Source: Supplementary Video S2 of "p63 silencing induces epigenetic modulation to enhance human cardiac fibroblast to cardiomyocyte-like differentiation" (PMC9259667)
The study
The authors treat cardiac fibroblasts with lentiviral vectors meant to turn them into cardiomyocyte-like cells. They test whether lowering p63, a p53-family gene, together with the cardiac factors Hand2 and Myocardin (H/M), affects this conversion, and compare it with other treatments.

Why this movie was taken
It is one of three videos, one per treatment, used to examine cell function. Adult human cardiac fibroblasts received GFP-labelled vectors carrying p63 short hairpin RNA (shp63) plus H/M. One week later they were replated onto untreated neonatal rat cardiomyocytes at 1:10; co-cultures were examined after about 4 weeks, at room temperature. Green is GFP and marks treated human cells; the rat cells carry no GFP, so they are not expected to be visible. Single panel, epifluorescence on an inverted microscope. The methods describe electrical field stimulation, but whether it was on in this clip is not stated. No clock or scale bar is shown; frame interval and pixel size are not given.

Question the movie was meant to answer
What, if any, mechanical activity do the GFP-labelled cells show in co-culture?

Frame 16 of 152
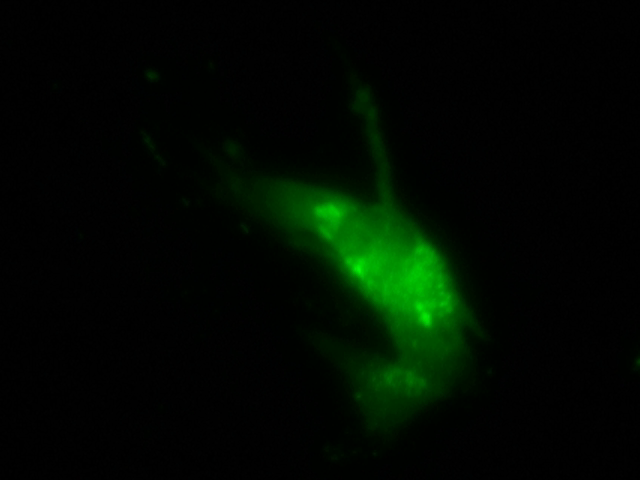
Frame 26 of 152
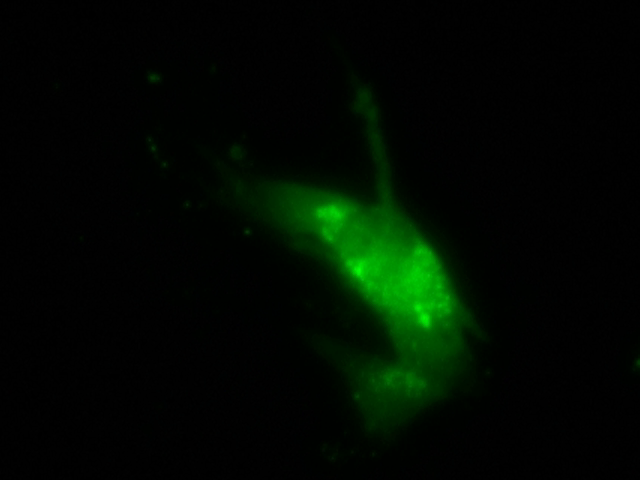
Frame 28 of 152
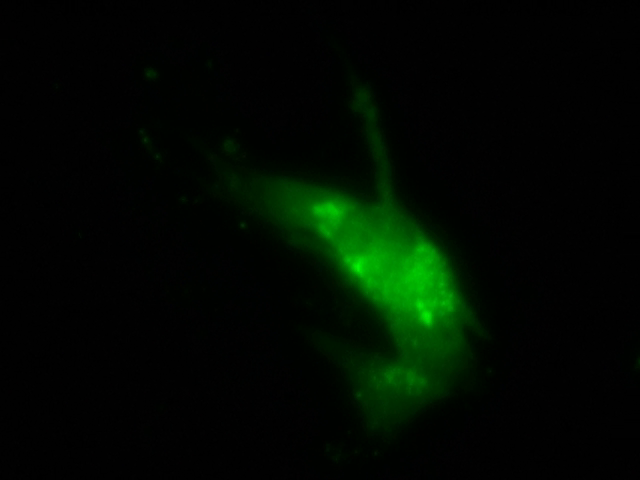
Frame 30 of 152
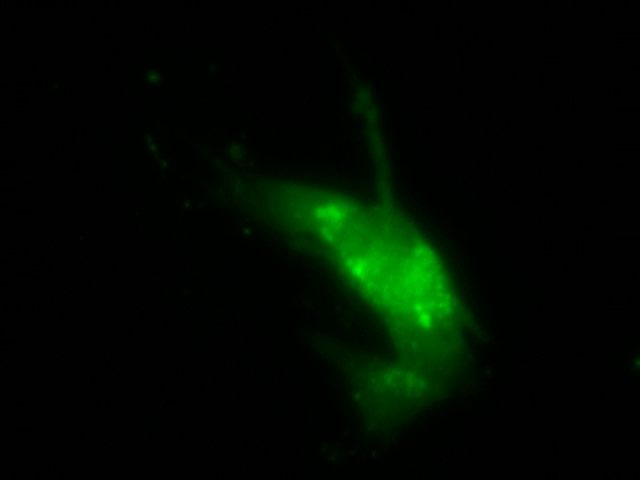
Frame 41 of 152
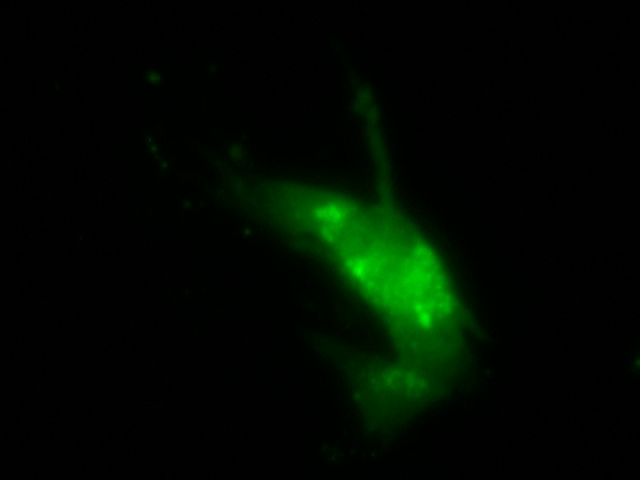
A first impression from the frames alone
Beat phase drifts slowly against the image clock, giving a vernier view inside the beat. The notes describe a pattern that repeats every 11 distinct images, but corresponding images change in a consistent direction. Stretch at 16, 39 and 63 is about 1.5, 1.9 and 2.4%. The image at 43 is blurred at about 2%, while 67 is compact at about 3%. Frames 26 and 50 are fully short, but 74 still holds about 0.8%. Frames 28 and 52 are fully stretched and compact, but 76 is doubled. Frame 36 is doubled, but 61 is compact and nearly short. In displayed order, all of these fit each group of images catching a slightly earlier phase of the beat. Inference: either the beat period is slightly longer than 11/5 image intervals, or the rhythm slows a little. If the period is constant, folding the 35 images on it would recover a beat profile finer than the image rate. A slight slowing would argue for spontaneous beating over fixed pacing.

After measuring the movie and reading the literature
Beating slips slowly against the camera, then slows
In one treated cell the beat is almost, but not exactly, locked to the camera, so later images catch a slightly earlier part of each beat, and near the end of the clip the rhythm either slows by about 2% or a small timing step occurs.

Three tests needed to settle cause cannot be run: camera timestamps, fast imaging, and stimulation on against off. What follows is one cell in one movie, with one other beating movie and one control.

The movie shows a GFP-labelled cell moved rhythmically among unseen rat cardiomyocytes. It holds 35 distinct images, then replays them from about frame 78; the replay adds no beats but measures noise, about 0.01 px for the body.

The first reader's observation holds. In 5 of 5 groups about 24 frames apart, the later image catches a slightly earlier part of the beat, for example 1.13, 1.19 and 1.69% stretch at frames 16, 39 and 63. Some early steps are too small to count alone. One period of 2.215 images folds the clip better than an exact 11-image repeat: rms 0.131 against 0.243 px and leave-one-out error 0.161 against 0.303. The beat can thus be drawn more finely than the image rate allows.

The reader offered a period just above 11/5 or a slowing rhythm. Both seem to contribute. A constant period is enough for the first 26 images (F = 0.2). Later the phase lags further, which a change from 2.207 to 2.247 images per beat describes well, even with the last three images removed. Against this, one small phase step near image 28 fits the left end and tail equally well; only the body prefers slowing. A timing fault in the recording is therefore a live rival.

S3 is better sampled. In 6 of 6 crossing series the intervals lengthen, from about 7.8 to 10.2 frames, although not strictly beat by beat, while images are evenly displayed. S1 has no beat above 0.004 px, and an injected 0.1 px beat was recovered.

Fixed pacing would not lengthen intervals in this way unless capture failed or a clock changed. I infer that the clips probably show unpaced beating; this rests chiefly on S3. Why the rate changes is untested. Aliasing could reverse the apparent direction, though departure faster than return mildly favours the order shown.

The paper reports synchronous contraction, and Fig. 5B shows evenly spaced traces. Filling in a beat from successive cycles is an established method, and unpaced rodent cultures are known to vary in rate. The finding is real but ordinary. Its use is a caution: rate and waveform should not be read from this clip without timestamps.

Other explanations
(1) Exact 11-image repeat: rejected (rms 0.243 v 0.131 constant v 0.047 kink). About 1%.
(2) One constant period, no change: enough for the first 26 images (F = 0.2); rejected for 35 images and also for 34 (kink rss ratio 2.65, null maximum 1.24). About 7%.
(3) Small hidden camera-timing step or jitter: for: a single step of -0.04 to -0.06 cycle fits left end and tail as well as slowing. Against: even display spacing, body prefers the kink, and S3 would need a much larger timing change. A whole dropped image would shift phase by about 0.45 cycle, which is not seen. About 30%.
(4) Fixed pacing with a steady camera: cannot explain S3's lengthening intervals unless capture failed or the stimulator was changed. About 15%.
(5) Looping or codec blending: the loop is real but begins after frame 77; most strongly displaced images lie outside the range of both neighbours, so are not mixtures. About 2%.
(6) Aliasing with true rate 1-f: the vernier stands, but the heart would be speeding up. Not excluded, mildly disfavoured by beat asymmetry. About 10%.
These overlap and do not sum to one.

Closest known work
NEAREST: PMC4263077 (passages opened). It states that frames from successive beats fill in phases when frame rate is not a multiple of heart rate. Same principle; it is a review of animal-heart imaging.
PMC6340645 (passages opened): rebuilds one cardiac cycle at finer time resolution from low-rate ultrasound; breaks down below about 5 frames per cycle, while S2 has 2.2. Different modality.
PMC9541716 (passages opened): unpaced murine cardiomyocyte cultures, and earlier neonatal rat monolayers, show fractal beat-rate variability, so small drifts are ordinary; no GFP co-culture.
PMC7720908 (listing only): temporal aliasing in microscopy; not opened.
PMC9259667 (source): same movies, no rhythm analysis.
LEFT AS NEW: only that these particular clips show the slip and the unsteady rate, in contrast with the even traces of Fig. 5B.

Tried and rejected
Registration on the faint specks and stalk was too noisy and was dropped, so the reader's speck positions were checked only by eye. A first S3 image list mixed codec refinements with new images, giving a weak chirp (rms 0.462 to 0.387); it was replaced by position-based grouping (0.65 to 0.24). S3 intervals are not strictly monotonic (8.8 then 8.3; 11.1 then 9.5). Beat-to-beat alternation was worse in S2 (0.215 v 0.131). Extra harmonics did not remove the misfit of a constant period (0.1305, 0.128). Uniform slowing across S2 was rejected (F = 0.2 in the first 26 images). S1 control: injected beats of 0.1, 0.3 and 1.0 px recovered as 0.097, 0.288 and 0.957 px; uninjected peak 0.004 px.

